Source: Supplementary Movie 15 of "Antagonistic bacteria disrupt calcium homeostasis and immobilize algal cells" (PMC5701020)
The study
The authors examine how the bacterium Pseudomonas protegens interacts with the green alga Chlamydomonas reinhardtii, and test what orfamide A, a cyclic lipopeptide secreted by the bacterium, does to this alga and to other flagellate algae.

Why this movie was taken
It is part of a comparison of several flagellate species from different taxonomic groups, each filmed before and after adding orfamide A. This one shows Euglena gracilis (strain SAG 1224-5/25, a euglenophyte) after treatment; Supplementary Movie 14 is the matching film before treatment. An 18 µl drop of culture (6 × 10^5 cells per ml) was placed on a glass slide and 2 µl of orfamide A in medium was added to a final concentration of 35 µM. For this species the methods describe filming after 5 min of exposure. Single bright-field view, greyscale, with no fluorescent marker or stain. No clock is printed and the frame interval is not stated. Scale bar 100 µm.

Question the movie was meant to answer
How do E. gracilis cells behave, in particular in their movement, in the presence of orfamide A?

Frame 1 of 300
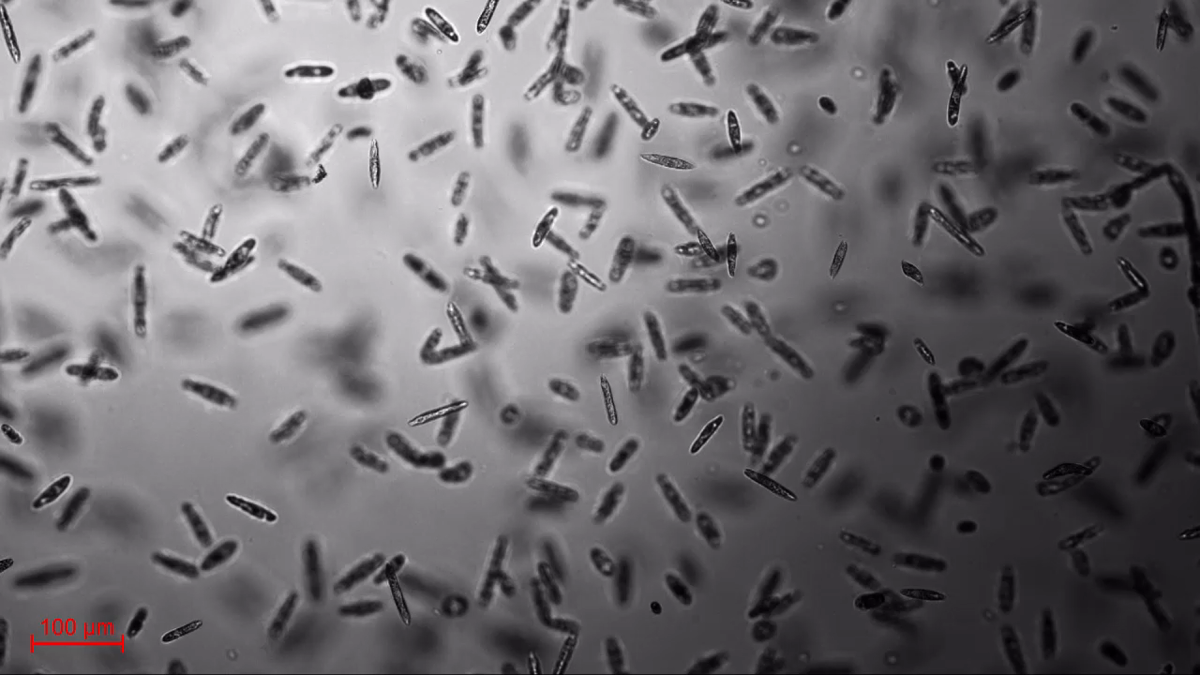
Euglena gracilis is a single-celled flagellate that normally swims by beating one long emergent flagellum, which arises from a reservoir at the anterior end and pulls the cell forward as it rotates. Beneath the plasma membrane, interlocking protein strips and microtubules form the pellicle, which holds the spindle shape but can slide to let the cell round up and squirm (metaboly). Chloroplasts, and paramylon granules that store carbohydrate, fill much of the cytoplasm.

The experiment asks whether orfamide A, an amphiphilic lipopeptide likely to act at membranes, disturbs this motility. In Chlamydomonas, calcium entry can trigger flagellar shedding; whether Euglena responds similarly is open.

After about 5 minutes of exposure, most cells remain elongated, roughly 40–60 µm long, with sharp outlines and granular, refractile contents, so the population shows no widespread lysis or rounding. A few compact, rounded profiles could be contracted cells or cells seen end-on. Cells lie at many depths and in all orientations, showing no common heading; the crossed and L-shaped groups are probably overlapping or touching neighbours. Flagella are not resolved at this magnification, so their presence cannot be judged. Nor can one frame separate swimming from stillness: displacement in later frames will have to tell.

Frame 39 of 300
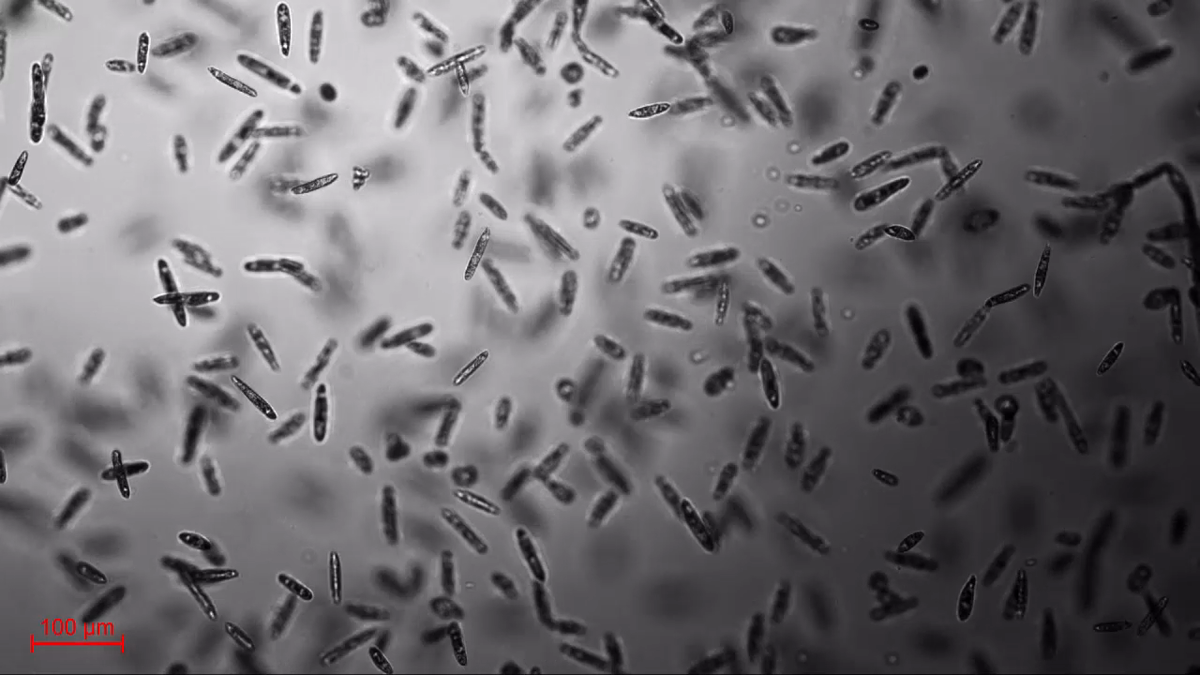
Many Euglena are still swimming under orfamide A, so flagellar propulsion has not failed across the population. Sharply focused, spindle-shaped cells keep taking new positions and headings at about 10 µm per frame on straight runs, while neighbouring cells and small free particles stay put. One angular fragment creeps only about 1 µm per frame, far too slowly for bulk flow to explain the swimmers. Sustained travel by straight, stiff-looking cells points to a beating emergent flagellum rather than metaboly, and implies that these swimmers have not shed it, although the flagellum itself remains unresolved.

A second group does not swim: about a third of isolated cells hold their place and angle over 9 frames, many with similar blur, so they probably lie at one depth, perhaps settled on the glass. Untreated Euglena also rest, but under a tenth hold still that long. Orfamide A could favour settling; a longer wait on the slide or a different focal plane could do the same.

Most crossed and L-shaped groups seen earlier dissolve quickly, supporting chance overlaps between swimmers at different depths rather than stable clumping. No lysis or general rounding is evident. Absolute speed needs the frame interval, but untreated swimmers advance at the same rate per frame.

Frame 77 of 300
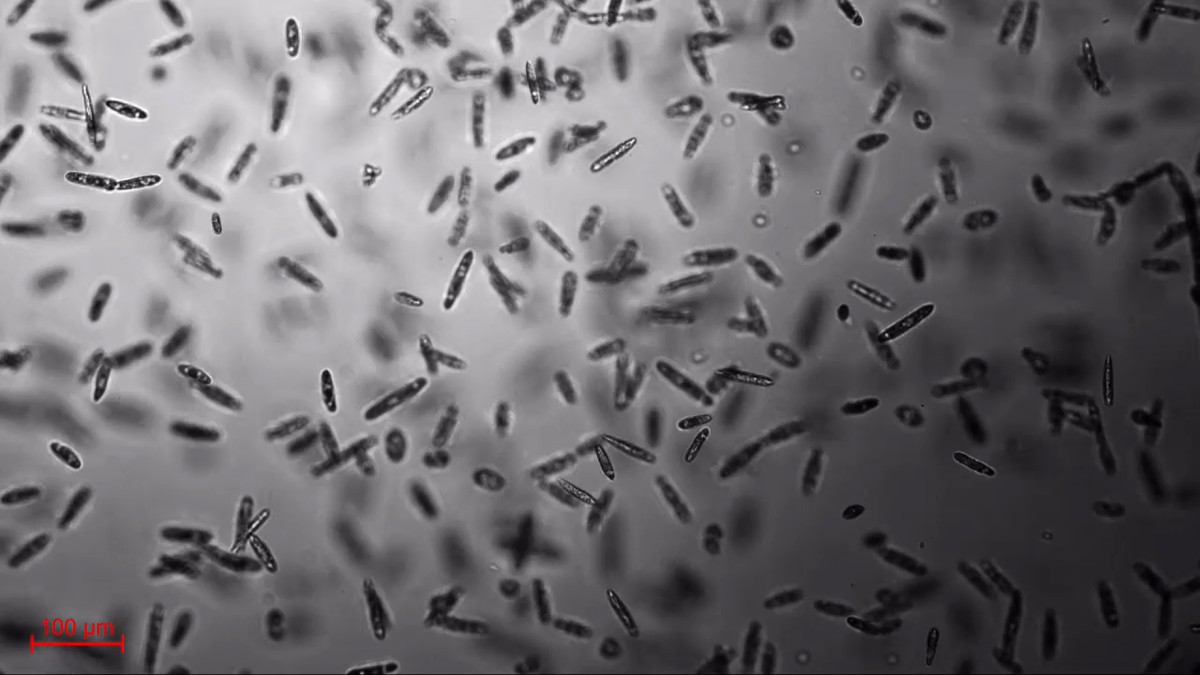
Euglena's propulsion is not only present but steady. One elongated cell glides along its own long axis in an almost straight line for about 300 µm over 26 frames, covering nearly equal distances in successive samples; another apparently advances about 270 µm in 19 frames on a different heading. Such persistent, axis-aligned travel without body squirming implies a continuing flagellar beat with steering intact, and argues against these swimmers losing the flagellum or stalling in this interval. Their rigid outline also suggests that the pellicle is not being thrown into metaboly.

Most resting cells keep their places while swimmers pass over or under them, but they are not frozen. One spindle shortens in place to an oval ring with a bright centre, while a ring elsewhere lengthens into a spindle. An elongated cell tilting between end-on and flat would do this, probably turned by its own flagellum or by passing neighbours; contraction could contribute. The resting group as a whole does not visibly grow, so no spreading arrest is seen, although a response completed during the earlier exposure could look the same. Lysis has not visibly increased. Orfamide A may reach the Euglena membrane without triggering flagellar loss, but this film cannot distinguish weak binding from tolerance.

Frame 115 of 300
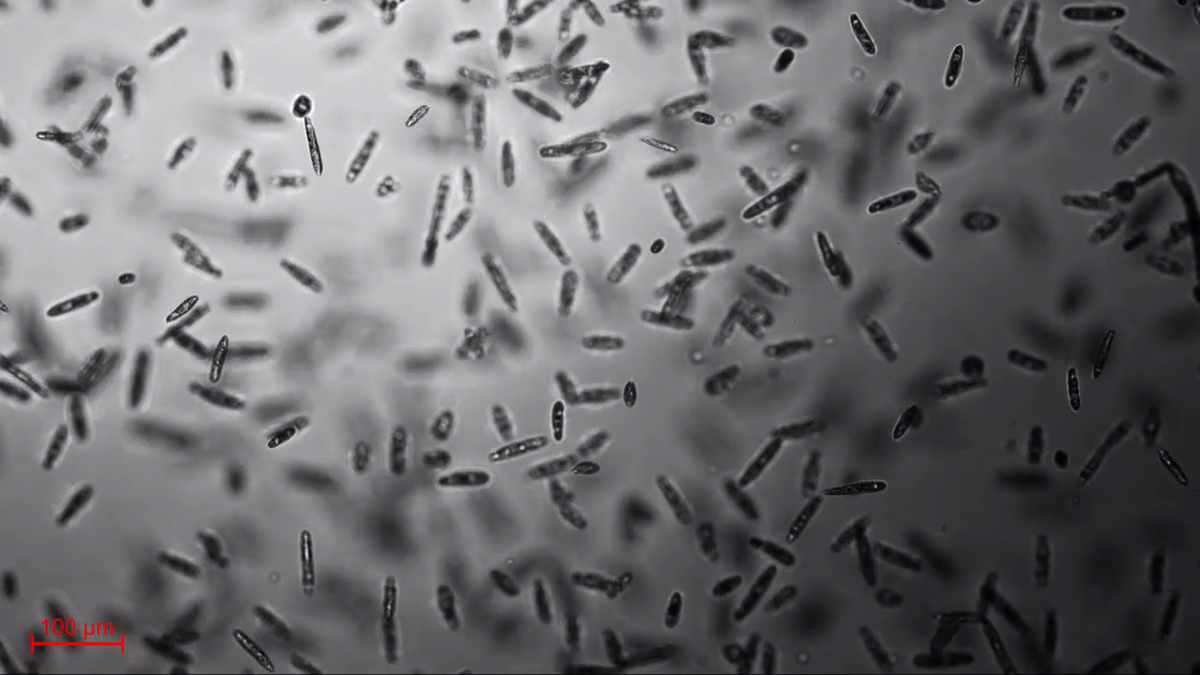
Euglena keeps the same steady propulsion through this interval. One slender, sharply outlined cell travels about 300 µm in 25 frames on a nearly straight, slightly curving path aligned with its long axis, covering similar distances between samples. That is roughly 12 µm per frame, close to the rate of the swimmers measured earlier, so the drive from the presumed flagellar beat shows no progressive decline. Its outline stays stiff, with no metaboly.

At the end, this swimmer's leading tip meets or overlaps a compact, round cell; without depth information, contact cannot be claimed. The round cell has shifted only about 30 µm over the last 13 frames and has come into focus. It could be an elongated cell turned end-on and changing depth, or a contracted one that moves poorly, so it is not evidence of damage.

Resting is not a permanent state for every cell. One spindle holds its place for some 20 frames, then swings its axis within a few frames and is gone by the end, so it was not immobilised for good. Another, seen as an oval ring, lengthens in place to a full spindle, as a tilted cell lying down would. Most other resting cells keep their positions, and none visibly lyses.

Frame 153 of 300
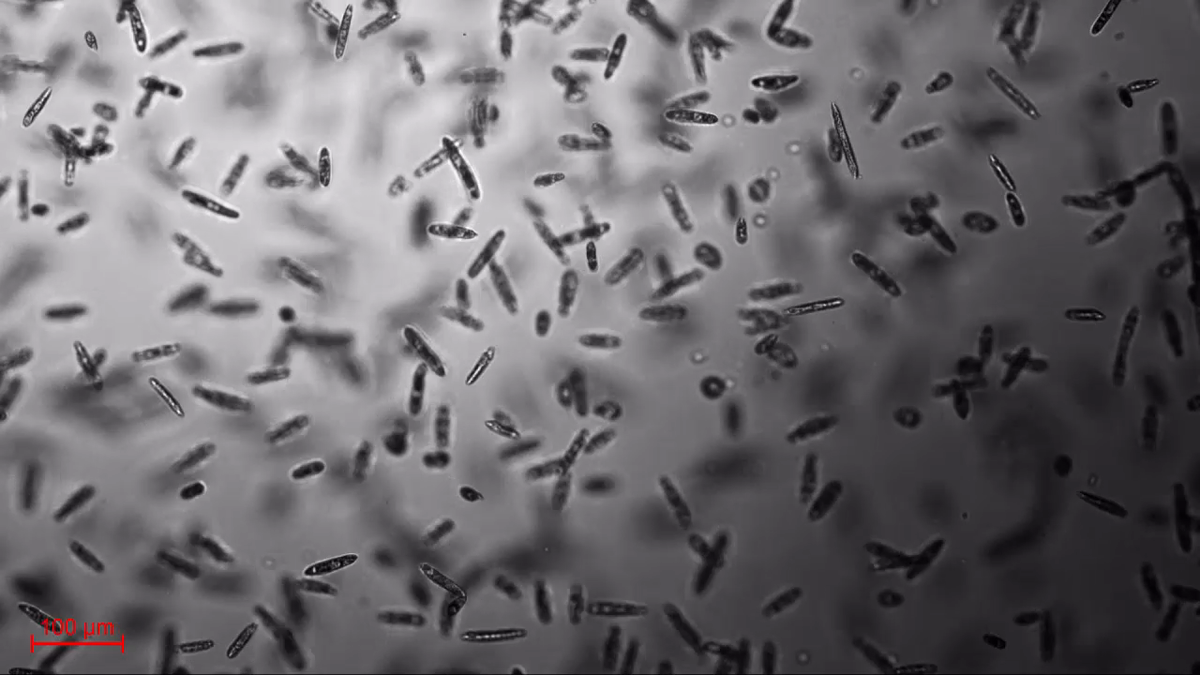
The slender Euglena that reached the round cell keeps swimming past it. Within about 6 frames it lies on the far side, having advanced about 80 µm on the same heading, so the meeting was a crossing or a brief touch with no lasting adhesion. Another stiff cell appears to cover about 150 µm in 13 frames along its long axis. Both rates, again about 12 µm per frame, show that propulsion has not weakened about halfway through the film.

The round cell stays nearly in place for several frames, then takes an oval profile. A spindle tilting from end-on would explain this without injury, though partial re-extension after metaboly remains possible; I cannot follow it confidently to the end.

A tapered cell and several neighbours keep their positions and angles even when swimmers cross them, supporting attachment or settling near the glass. Other resting cells change profile without leaving: two spindles shorten to compact, ring-like outlines, and a third goes from oblong to a broad base with a narrow tip. Tilting toward end-on fits the ring-like pair; the flask shape could be a tilt or true pellicle contraction. None swells or bursts, so the plasma membrane appears to hold under orfamide A.

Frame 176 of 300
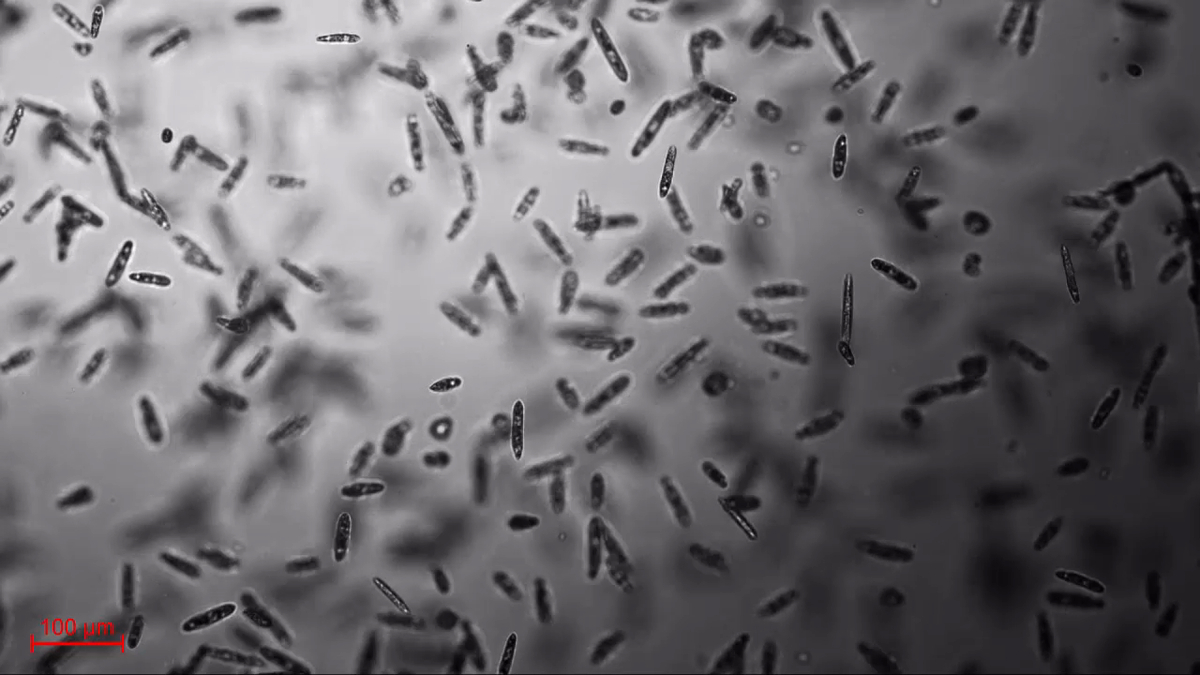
The swimming Euglena keep their drive, and the resting group stays put. One stiff cell covers about 120 µm in 11 frames and another about 140 µm in 15, both along their long axes with nearly equal steps. That is roughly 9–11 µm per frame, near the earlier rates; with so few cells tracked, the small spread probably reflects individual variation or tilt out of the focal plane rather than slowing. The second swimmer passes a resting neighbour without shifting it.

Not all motile cells run straight. One cell, if I follow it correctly, advances only about 70 µm in 19 frames while its profile changes from compact to slender, back to compact, then elongated at a new angle. Repeated reorientation, seen foreshortened, fits best, although metaboly is possible. Untreated Euglena also turn this way, so it need not be an orfamide A effect. Similarly, a round profile nearby briefly looks pear-shaped, then round again, favouring an end-on, tilting spindle over permanent rounding.

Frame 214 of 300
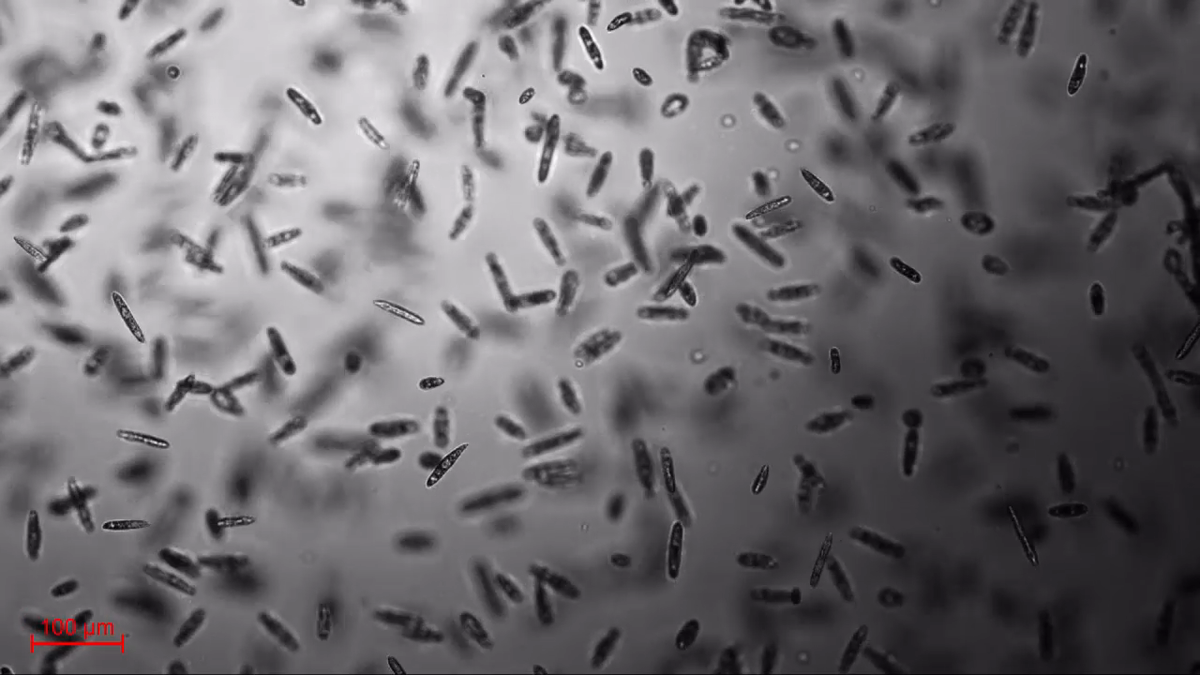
Euglena propulsion still holds about 70% of the way through the film, so continued exposure to orfamide A brings no visible loss of swimming. A stiff, sharply outlined cell covers about 220 µm in 19 frames along its long axis. At roughly 11–12 µm per frame in nearly even steps, it matches the earliest swimmers measured. A thicker cell nearby advances more slowly, about 8 µm per frame over 12 frames; it then seems to blur and foreshorten, more consistent with tilting in depth than with failing drive.

Most resting cells, including the tapered one, keep their places and angles, but at least one ring-shaped profile lengthens in place into a short spindle, as a cell lying down from end-on would. One sharply focused cell, apparently the same individual throughout, shifts only about 15 µm in 38 frames while its profile shortens. Poorly moving cells are therefore not confined to the single blurred layer suggested earlier.

A swimmer turns inside a hook-shaped resting group: its axis swings from lying along one limb, to crosswise, to bridging the open side. The broad rounded profile that ends the interval is thus swimmer and resting cells overlapping, not a rounded cell.

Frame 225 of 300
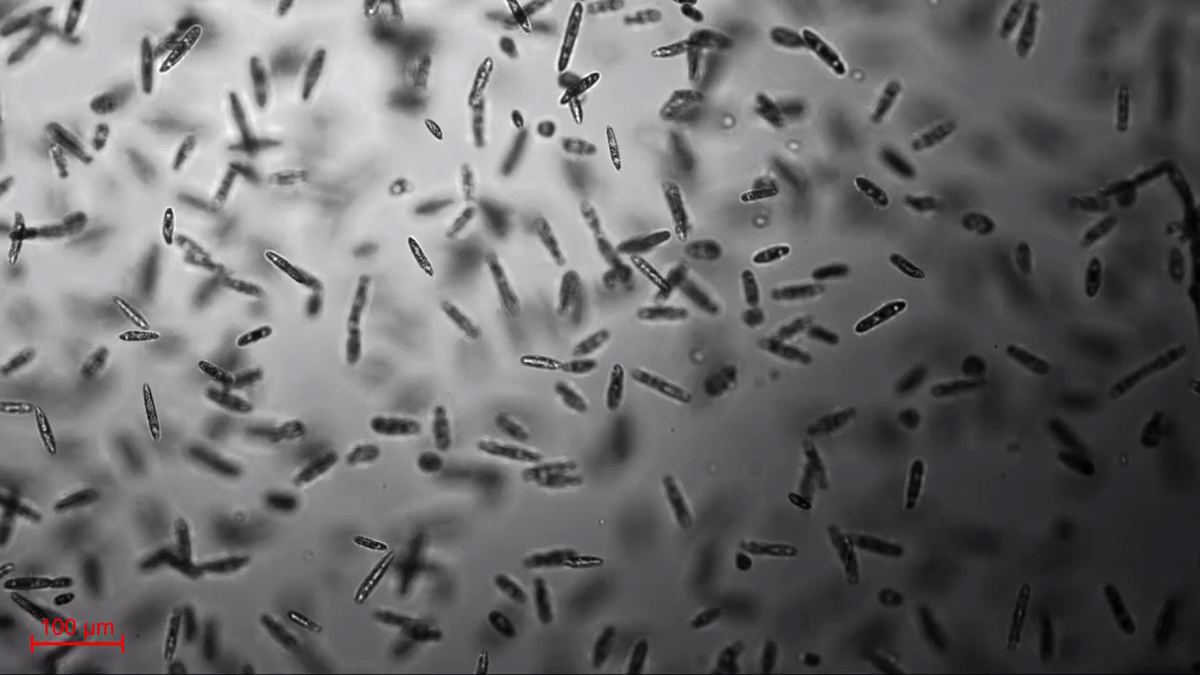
The flagellar drive of these Euglena now shows more than thrust. One slender, stiff cell covers about 105 µm in 11 frames, and its long axis swings to one side, back past its heading, then returns as the path weaves slightly. This fits the helical swimming known in untreated Euglena, in which the flagellum also rolls the body about its axis, letting the photoreceptor scan for light. The roll itself is not resolved, so this remains an inference.

Two other stiff swimmers travel about 130 and 140 µm, while a thicker, granule-rich cell covers roughly 200 µm, about 18 µm per frame. Swimming rates therefore vary more between individuals than the earlier values near 12 suggested, with no sign of late slowing under orfamide A.

The tapered cell and its resting neighbours remain in place. The broad rounded profile noted last has given way to crossed, elongated cells, supporting overlap rather than rounding.

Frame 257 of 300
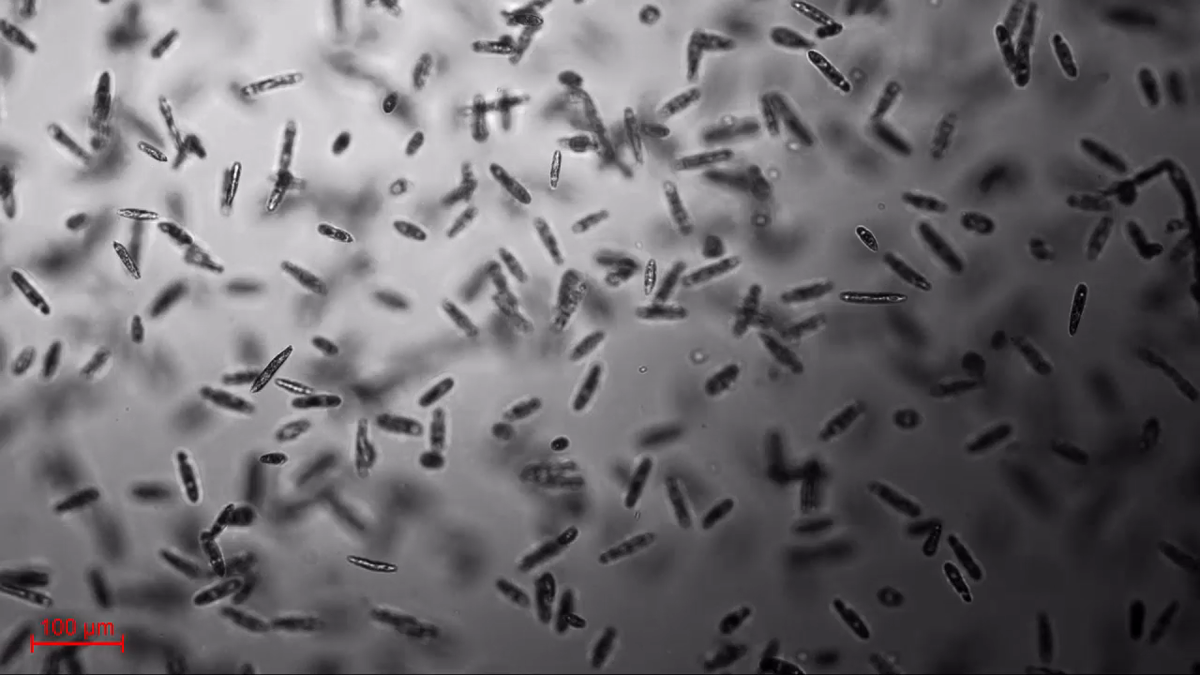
Euglena propulsion holds about 85% of the way through the film. One stiff, slender cell covers roughly 230 µm in 21 frames along its long axis, or about 11 µm per frame, close to the earliest swimmers. Its heading bends only gently near the end, so thrust and steering both continue under orfamide A.

More telling is a cell that stays in place near one resting group. Its profile goes from oblong to nearly round and back to oval over about 30 frames, while its centre hardly moves. A spindle pivoting about an anchored or slowed end would look like this, perhaps turned by its own flagellum; in-place metaboly is the alternative. Either way, staying put need not mean a fixed angle.

Resting can also end. One spindle that begins the interval at rest swings its axis and has left its place within about 25 frames, so it had been neither killed nor permanently attached. The tapered cell and several neighbours keep their places and angles as swimmers cross them. Lysis or lasting rounding is still not evident.

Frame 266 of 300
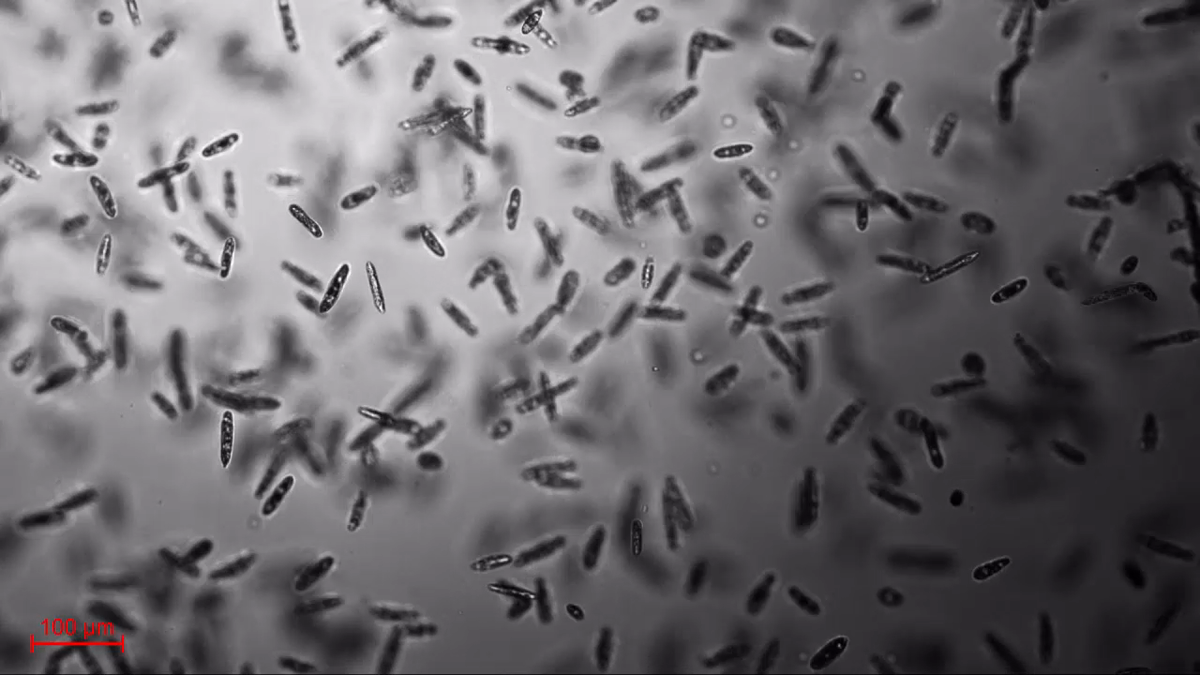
Here a Euglena changes course while keeping its thrust, so orfamide A has not abolished steering in this cell. Followed through closely spaced frames, it first drifts only about 25 µm in 4 frames as its profile shrinks from oval to compact and then lengthens to a slender spindle. Its long axis then swings by about 60°, and it leaves along the new heading at roughly 10 µm per frame. Foreshortening during a turn explains this better than metaboly, because the cell emerges stiff and at full length. It also strengthens the reorientation reading of the earlier slow, shape-changing cell. In untreated Euglena such turns come from altered flagellar beating, often after a change in light; what prompted this one is unknown.

Nearby, a darker spindle covers about 110 µm in 9 frames, curving gently, while another cell runs straight at about 8 µm per frame. The resting neighbours they pass keep their places and angles, and there is still no visible lysis.

